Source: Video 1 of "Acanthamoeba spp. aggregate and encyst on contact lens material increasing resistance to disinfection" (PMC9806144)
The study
The authors place trophozoites (the motile form) of six Acanthamoeba strains on common contact lens materials, follow their behaviour for 72 h, and also examine gene expression and survival in lens disinfecting solutions.

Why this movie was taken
It is the time-lapse for one strain, Acanthamoeba castellanii ATCC 30010 (strain identified from the file number and supplement list; not printed in the frames). About 3,000 trophozoites per well were added in ¼ Ringer's solution, without nutrients. Brightfield images (4×, 2×2 stitched) were converted to binary: white is amoebae, singly or touching; black is background. There is no fluorescent marker. Panels, left to right: top, lehfilcon A, comfilcon A, senofilcon A; middle, samfilcon A, fanfilcon A, omafilcon A; bottom, etafilcon A, No Lens (polystyrene well), clock and scale bar (2000 µm). Images were taken every 3 min for 12 h, then for 30 min at 24, 48 and 72 h, so time jumps late in the movie. A wrinkle in a lens can give a ring pattern.

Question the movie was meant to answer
How do the number, size and distribution of the white particles change over time, and does this differ between lens materials and the no-lens well?

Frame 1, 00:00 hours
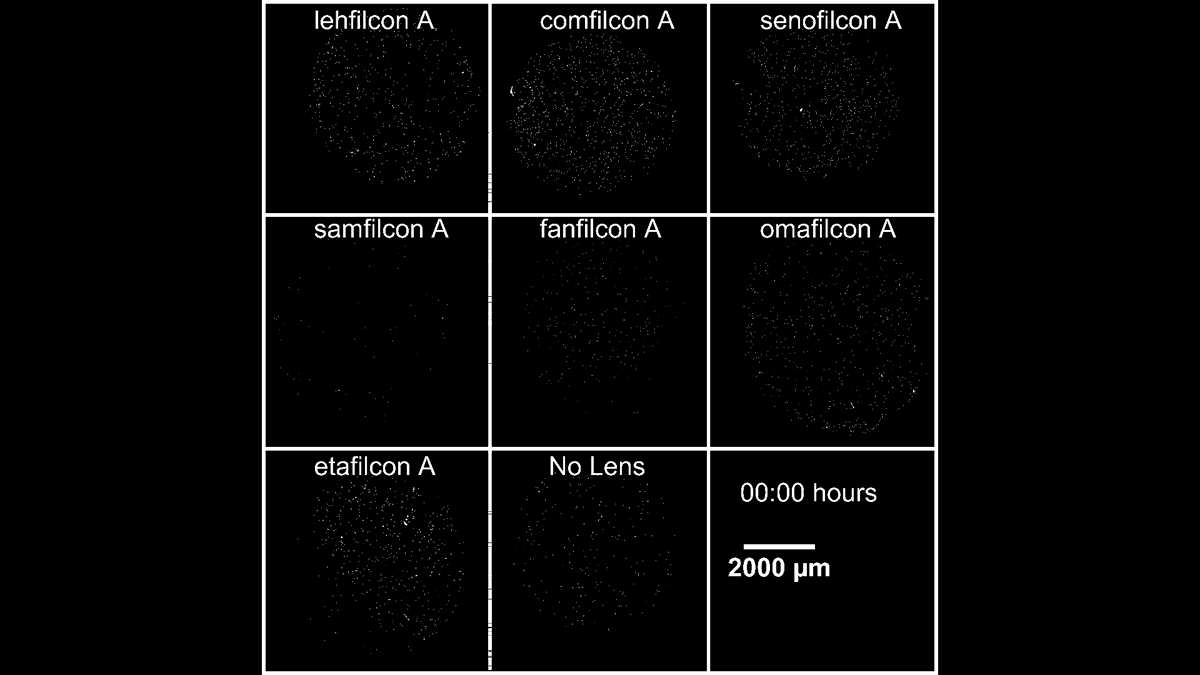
Acanthamoeba castellanii trophozoites are free-living, crawling amoebae, typically about 15–35 µm long. In other work, actin polymerisation pushes out their pseudopods and spiny acanthopodia, myosin contraction draws the cell body forward, and surface proteins, including a mannose-binding protein, help them grip what they touch. They normally graze on bacteria. Here Ringer's solution offers no food, so growth should be limited, and prolonged starvation can drive trophozoites to encyst. The experiment asks whether the lens surface changes how these hungry cells attach, move and associate with one another, with bare polystyrene as the comparison.

At the start, the amoebae are dispersed across each roughly circular area, almost all as specks small enough to be single cells or a few touching. The rare larger particles, as on comfilcon A and etafilcon A, could be small clumps carried over from the inoculum, or debris or lens edges. Comfilcon A shows the most particles (about 620), senofilcon A, omafilcon A, lehfilcon A and etafilcon A an intermediate 380–460, the no-lens well and fanfilcon A only about 140–175, and samfilcon A about 40. Since every well nominally received about 3,000 cells, these differences probably reflect incomplete settling, focus on a curved lens or thresholding rather than an established preference. Adhesion itself cannot be judged from one frame.

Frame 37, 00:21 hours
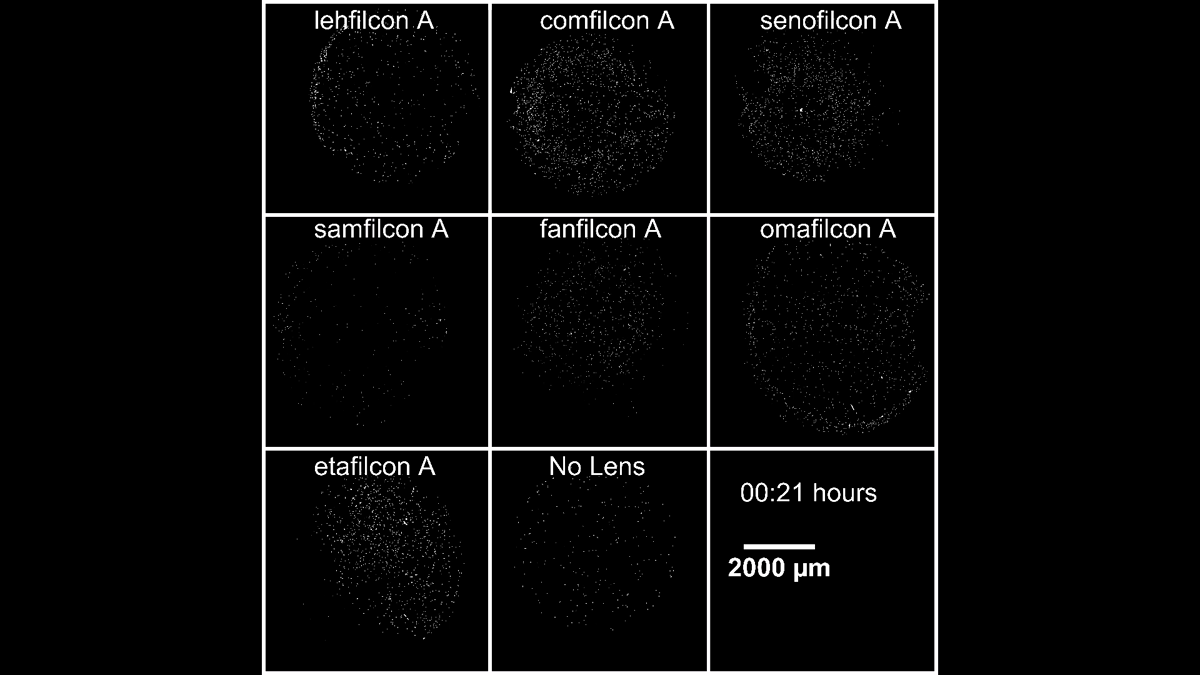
The amoebae are probably still coming to rest on the lenses rather than multiplying. Over these 21 minutes countable particles rise by about 40–55% on comfilcon A, senofilcon A and omafilcon A and by about 70% on etafilcon A, while the emptiest lenses gain most for their size, fanfilcon A more than doubling and samfilcon A more than tripling to about 145. Acanthamoeba needs many hours to divide even when fed, so late settling, or cells flattening and coming into focus and above threshold, fits better. The no-lens population rises only about 10%, suggesting that most of its cells had already settled, so unfinished settling does not easily explain its low count.

Position is changing too. On lehfilcon A, where the total hardly changes, amoebae build up along one margin from about 9–12 minutes while the interior thins, and omafilcon A gains cells around its rim. Senofilcon A and etafilcon A thin out on one side. Weakly attached cells sliding along the curved lens or carried by fluid could do this; crawling may contribute, but directed migration is not shown. The new arrivals remain small specks, so there is no clear aggregation yet.

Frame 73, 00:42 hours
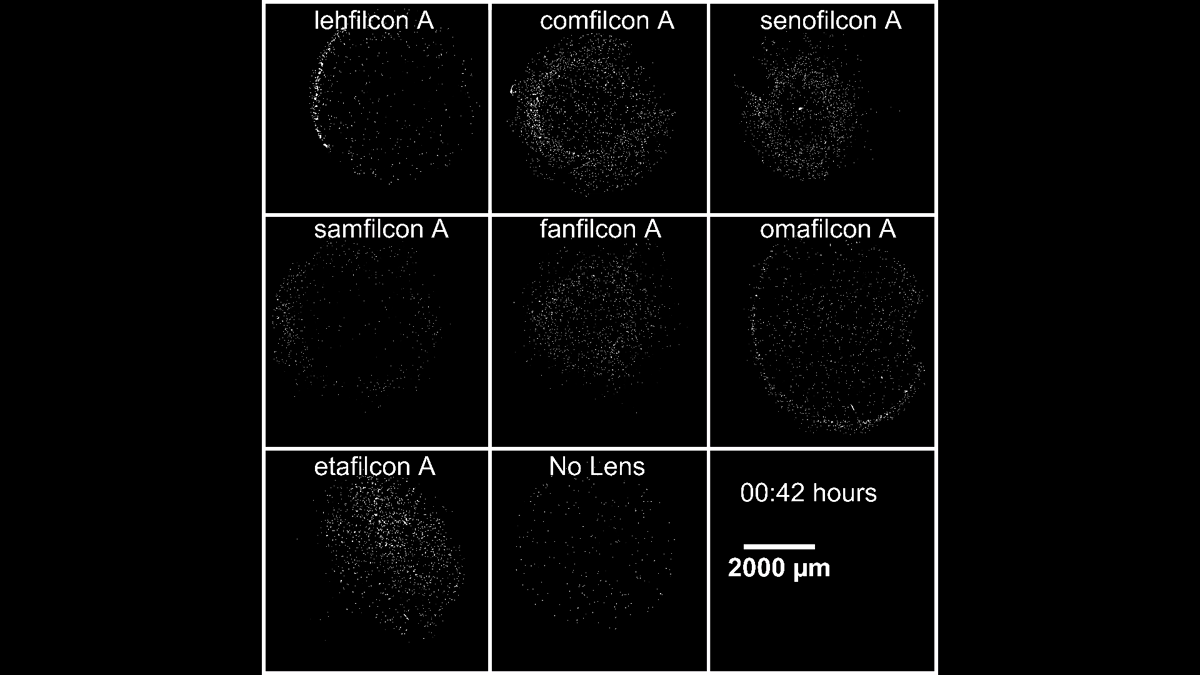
The amoebae on the lenses are being gathered into bands and rings, while those on bare polystyrene stay scattered. On lehfilcon A the marginal band tightens into an almost continuous line of touching cells. Comfilcon A cells concentrate along an inner arc, senofilcon A cells form a ring around a sparse centre, and the population along omafilcon A's rim narrows. Samfilcon A gains cells mainly near one margin, and fanfilcon A also becomes denser, so some cells are probably still settling or coming into focus.

Randomly crawling cells should spread out, so these patterns more likely follow lens shape: weakly held amoebae probably slide or drift into low points and wrinkles. Crawling could help, but no signalling between cells is shown.

Crowding brings cells into contact, and larger particles now dot the lehfilcon A and comfilcon A bands and the etafilcon A interior. These could be early clumps, but binary images cannot separate adhesion from mere touching. The sparser no-lens cells offer fewer encounters, so they do not yet isolate a material effect.

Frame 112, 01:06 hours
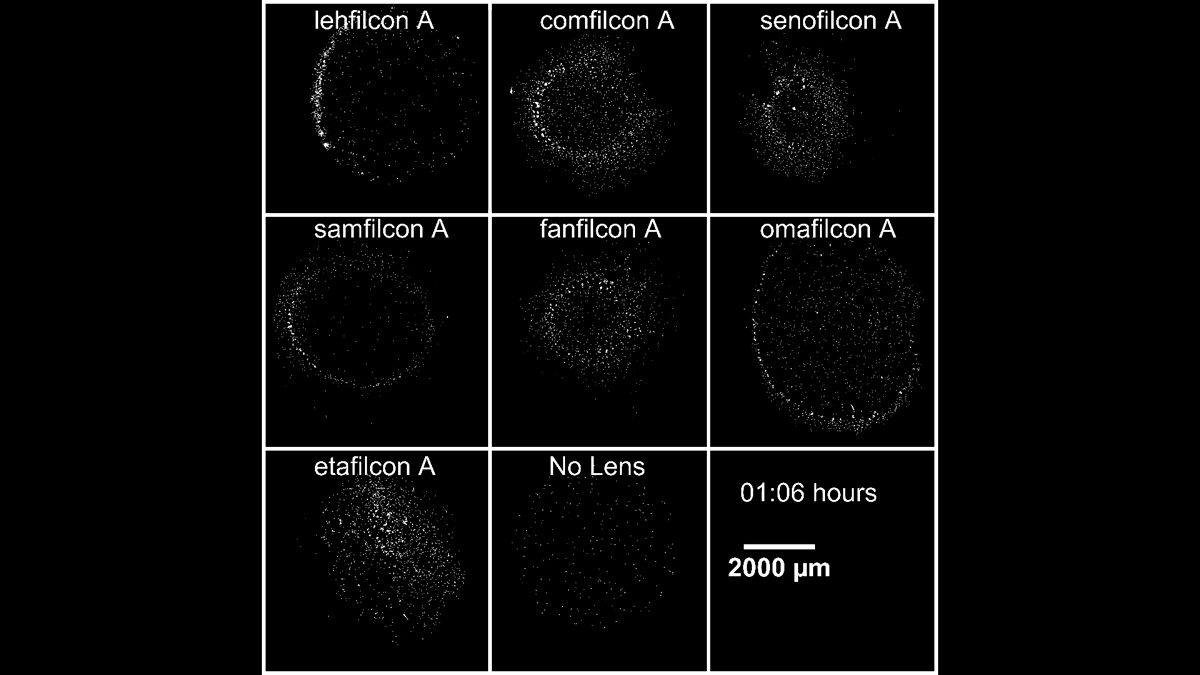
The amoebae appear to be moving from crowding to clumping. Along comfilcon A's inner arc, the diffuse band gradually resolves into a row of larger particles with gaps between them, clearest after about 00:54. Similar particles grow on senofilcon A's inner ring edge, around fanfilcon A's thinning centre and along omafilcon A's rim, and more gather in etafilcon A's interior. Passive sliding alone would more readily leave a continuous line, so the beading suggests that neighbours draw together and stay in contact. The gaps are roughly 100–200 µm, probably within crawling range over 24 minutes. Cell–cell adhesion is likely, but chance packing remains possible and no chemical attraction is shown.

Samfilcon A cells are at the earlier stage, concentrating into a thin ring, while lehfilcon A's marginal band broadens instead of tightening further. Cells without a lens remain scattered specks, but their low density still limits encounters.

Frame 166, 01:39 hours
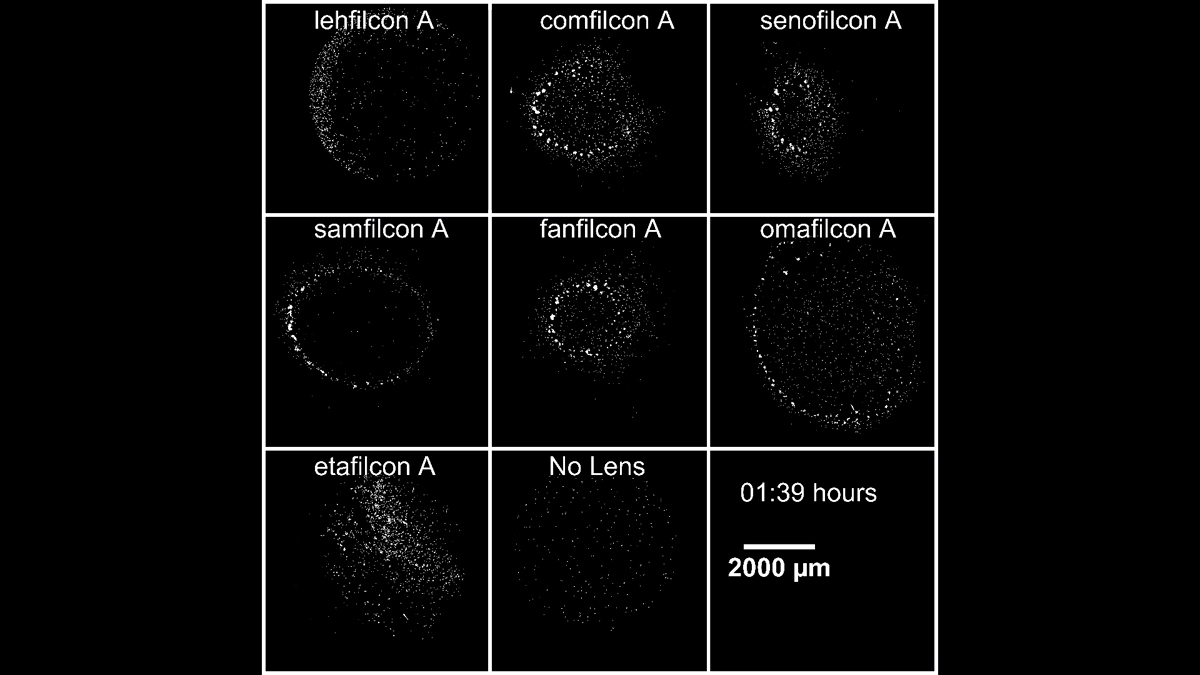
The amoebae are consolidating into true clumps on several lenses but not on others. On comfilcon A and fanfilcon A, the beads grow and extend around the ring while loose cells nearby thin out, so clumps probably grow by capturing neighbours and merging, not by division. Senofilcon A's population also draws in around its enlarging clumps, and samfilcon A's thin ring now beads along its densest margin.

Omafilcon A gives the best evidence of adhesion: from about 01:12 a clump moves inward near the top, covering roughly 0.9 mm without breaking up. Such steady travel suggests passive sliding or drift, with cells gripping one another better than the lens, though collective crawling is not excluded.

Lehfilcon A cells do the opposite, spreading from their crowded margin into a broad band of specks. Its earlier large particles were therefore probably loose contacts, not lasting clumps, and crowding alone does not ensure aggregation. Etafilcon A's clumps gain little, and cells without a lens remain scattered.

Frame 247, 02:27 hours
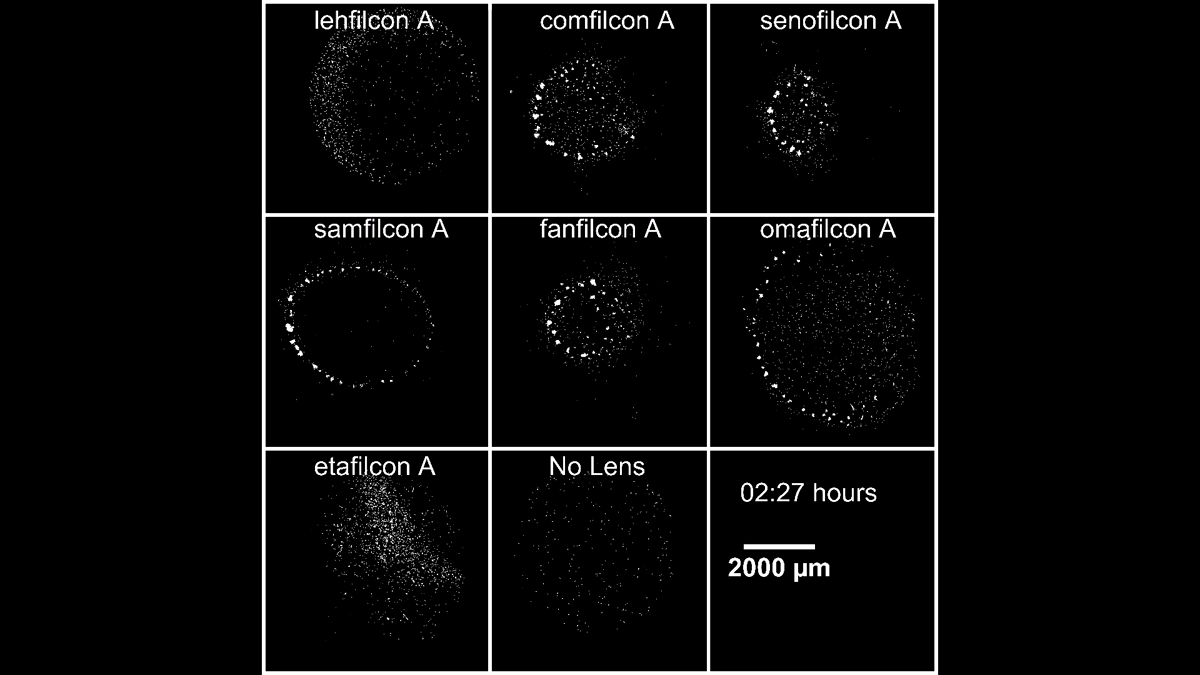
The amoebae are now coarsening into fewer, larger clumps on comfilcon A, senofilcon A and fanfilcon A. Neighbouring beads merge, gaps widen and the halo of loose cells thins, so clumps probably grow by recruitment and fusion. Cells stacked within a clump would be hidden, so lost white area need not mean lost cells. Samfilcon A's beading, first confined to its densest margin, extends around much of the ring from about 02:03. Omafilcon A is mixed: its rim cells gather into discrete clumps while interior cells stay mostly single. Its travelling clump covers roughly another 0.9 mm and joins the row along one side of the rim, as a weakly held body sliding toward a low margin would.

Lehfilcon A's band keeps spreading inward by a few hundred micrometres without clumping. That pace is within reported Acanthamoeba crawling speeds, about 12 µm/min (PMC8398851), so cells probably grip and disperse individually, though drift is possible. Etafilcon A's larger interior particles mostly break up into specks; they now look like loose contacts rather than the clumps I called them earlier. No-lens cells remain scattered and sparse.

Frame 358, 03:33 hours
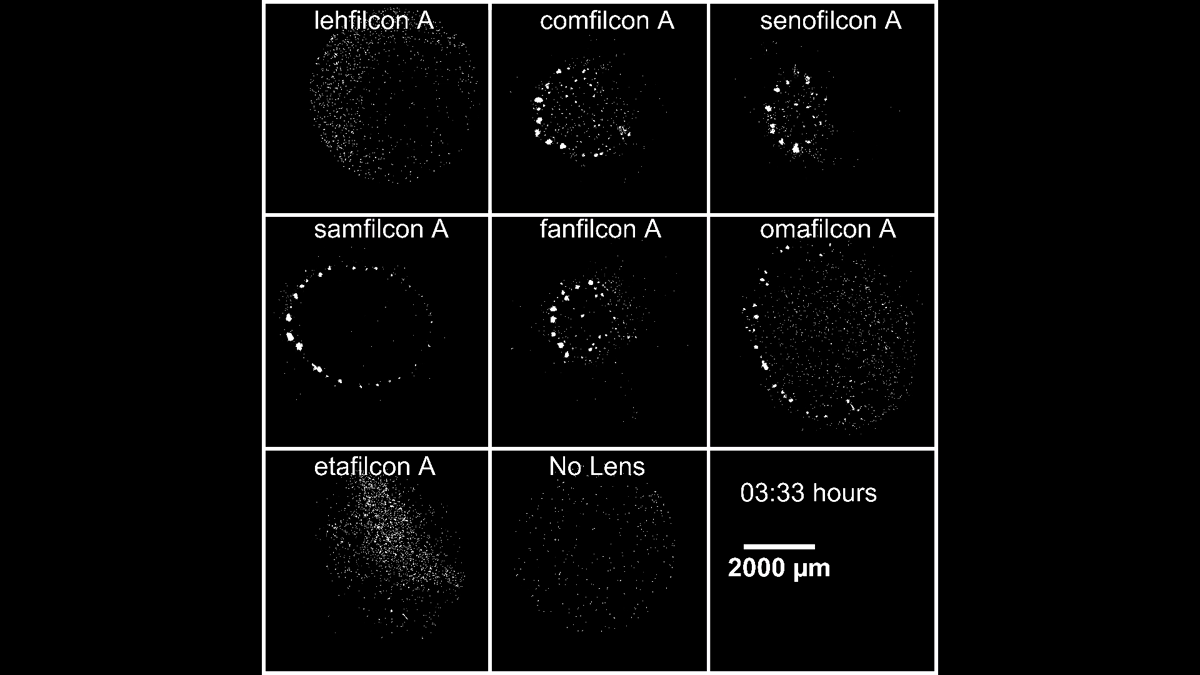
The amoebae keep coarsening into fewer, more separate clumps on comfilcon A, senofilcon A, fanfilcon A and samfilcon A. The change is gradual: neighbouring beads join and loose cells thin out, leaving some clumps about 200 µm across, probably many cells each. Gaps of several hundred micrometres now separate many of them, so further mergers may slow unless whole clumps move. Cells probably pull on one another through adhesive contacts and actomyosin, drawing clumps compact, although slope-driven sliding could also bring them together. Omafilcon A consolidates along one side of its rim, while its lower rim loses small clumps to merging, dispersal or sliding.

Lehfilcon A's band keeps spreading, evening out its density as independently crawling cells would. Etafilcon A stays densely populated yet mostly unclumped, so crowding alone cannot explain aggregation; the lens material or shape probably matters too. No-lens cells stay single, but their count creeps up from about 220 to 245 and they begin to crowd one upper margin. Cells crawling in from outside the imaged disc could explain this; late detection or slow division is also possible. Loss of specks near clumps fits recruitment, but detachment is not excluded.

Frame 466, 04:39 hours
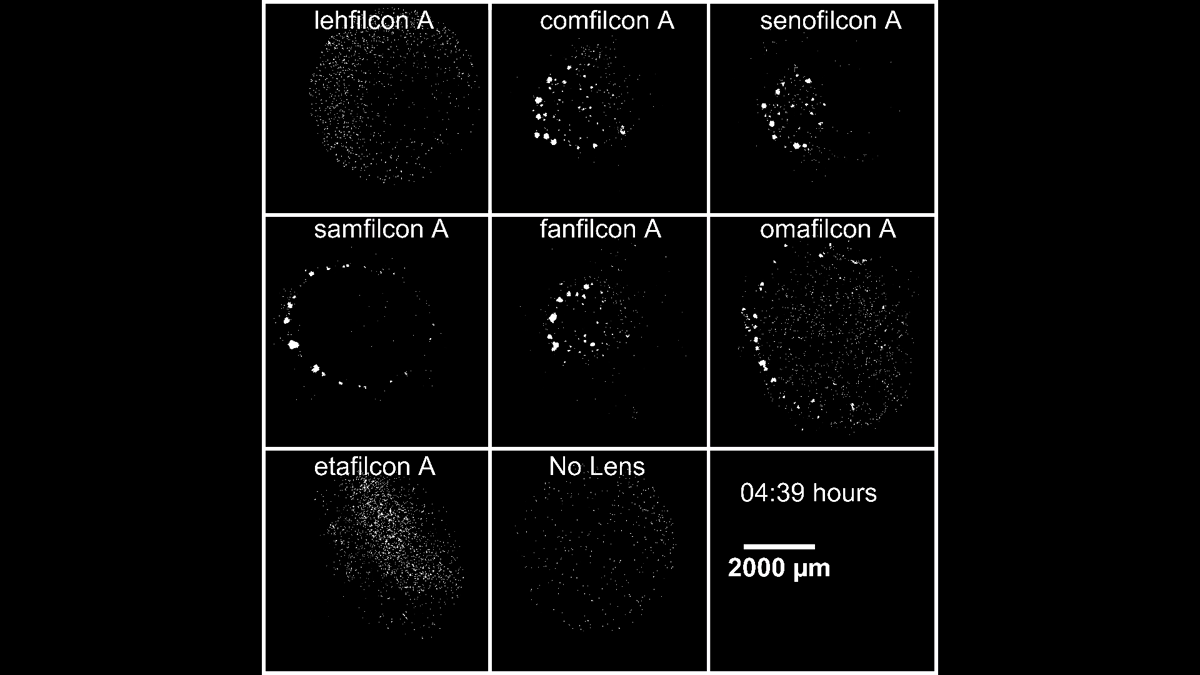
Whole clumps of amoebae are now moving and fusing, so coarsening continues on the aggregating lenses; the slowdown I suggested earlier has not set in. Neighbouring clumps on samfilcon A and fanfilcon A, roughly 300–400 µm apart centre to centre, join within about 20 minutes. Fanfilcon A's fused mass is elongated at first, then grows more compact. On comfilcon A, a loose patch opposite the main arc draws in by about a third over an hour but is still ragged, and clumps at the arc's lower end draw closer without fusing.

This joining and drawing-in suggest that adhesive contacts let crawling, contracting cells pull on one another. Sliding could still deliver clumps to each other, but explains less readily why a loose patch tightens in place.

Omafilcon A's rim clumps persist beside a mostly single-cell interior. Lehfilcon A cells become more evenly spread, while etafilcon A and no-lens cells remain essentially unclumped, keeping the difference between surfaces clear. No-lens cells go on crowding along their one margin without sticking together, so closeness alone does not make them clump, though they are still sparser than on the lenses.

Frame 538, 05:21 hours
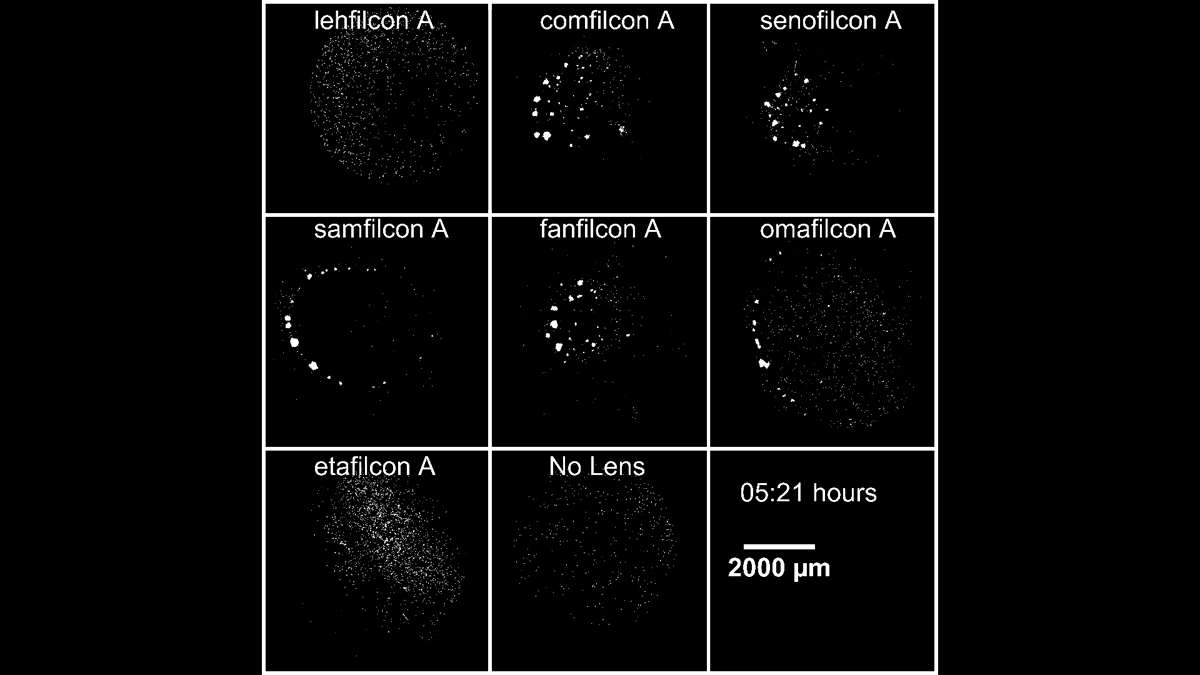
On omafilcon A, rim clumps are now fusing, so aggregation along this margin is catching up with the other lenses. Two neighbours roughly 500 µm apart close the gap over about half an hour, touch near 05:06 and form one irregular mass by 05:15. Clumps above it become elongated and nearly linked. This fits adhesive cells crawling and pulling on one another, with sliding along the rim still possible. However, about a quarter of omafilcon A's visible particles, including small clumps at the top and lower rim, cells just outside the rim and interior specks, vanish in a single 3-minute step at 04:57–05:00. The rim clumps do not move in that step, so recruitment, death or a sideways lens shift cannot explain it; a change of focus or detection is more likely.

On comfilcon A, two of the three lower-arc clumps that had been drawing together now merge, and the opposite patch packs into a denser core by about 05:00, still fringed by loose cells. Samfilcon A and fanfilcon A clumps also creep along their rings toward neighbours. Lehfilcon A, etafilcon A and no-lens cells remain essentially dispersed.

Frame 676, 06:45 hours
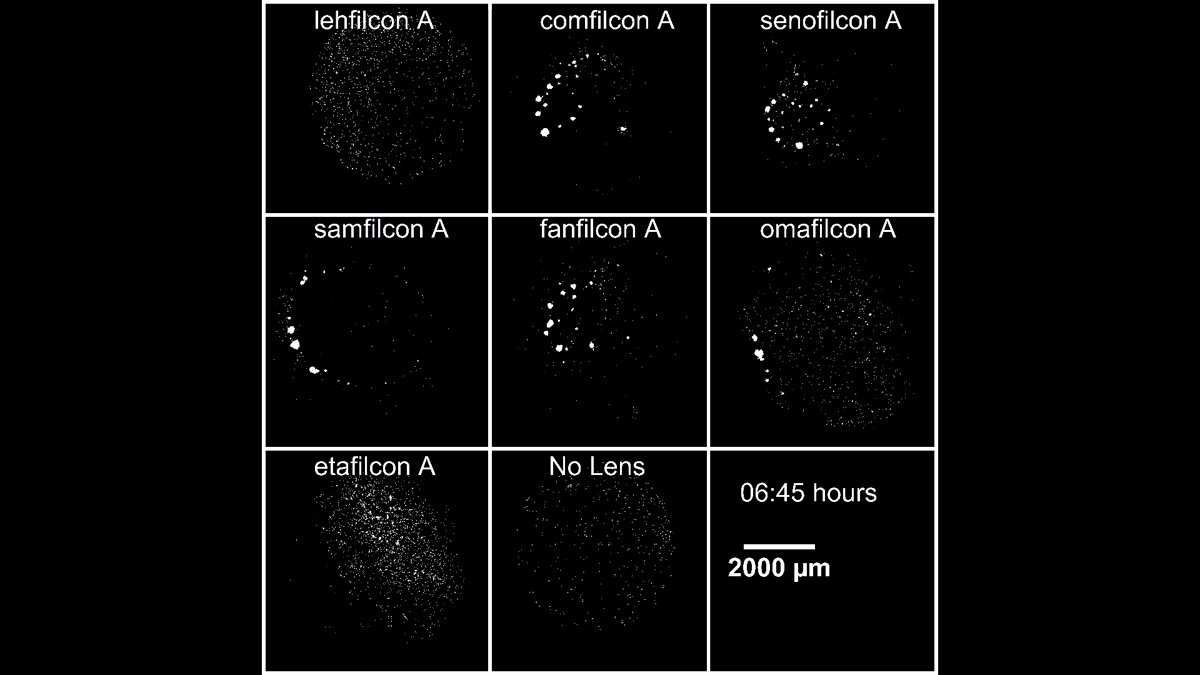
Aggregation is still advancing by fusion followed by compaction. The last two large lower-arc clumps on comfilcon A, about 270 µm apart, join by 05:48 and then round up. Senofilcon A's lowest pair fuses by 05:36, and samfilcon A's neighbouring pair more gradually. On fanfilcon A, loose small clumps condense into one opposite the main arc, while its larger clumps mostly persist. Rounding after contact suggests that adhesive cells pull the joined mass tight, probably through actomyosin contraction.

On omafilcon A, the irregular rim mass absorbs its neighbour between 06:03 and 06:18, and the clumps above unite and approach it. Their convergence is hard to explain by uniform sliding in one direction, though sliding toward a shared low point remains possible.

A few larger particles appear in etafilcon A's interior by 06:30. They may be early clumps, but similar ones dispersed before. Lehfilcon A cells remain dispersed and fairly even, and no-lens cells stay scattered.

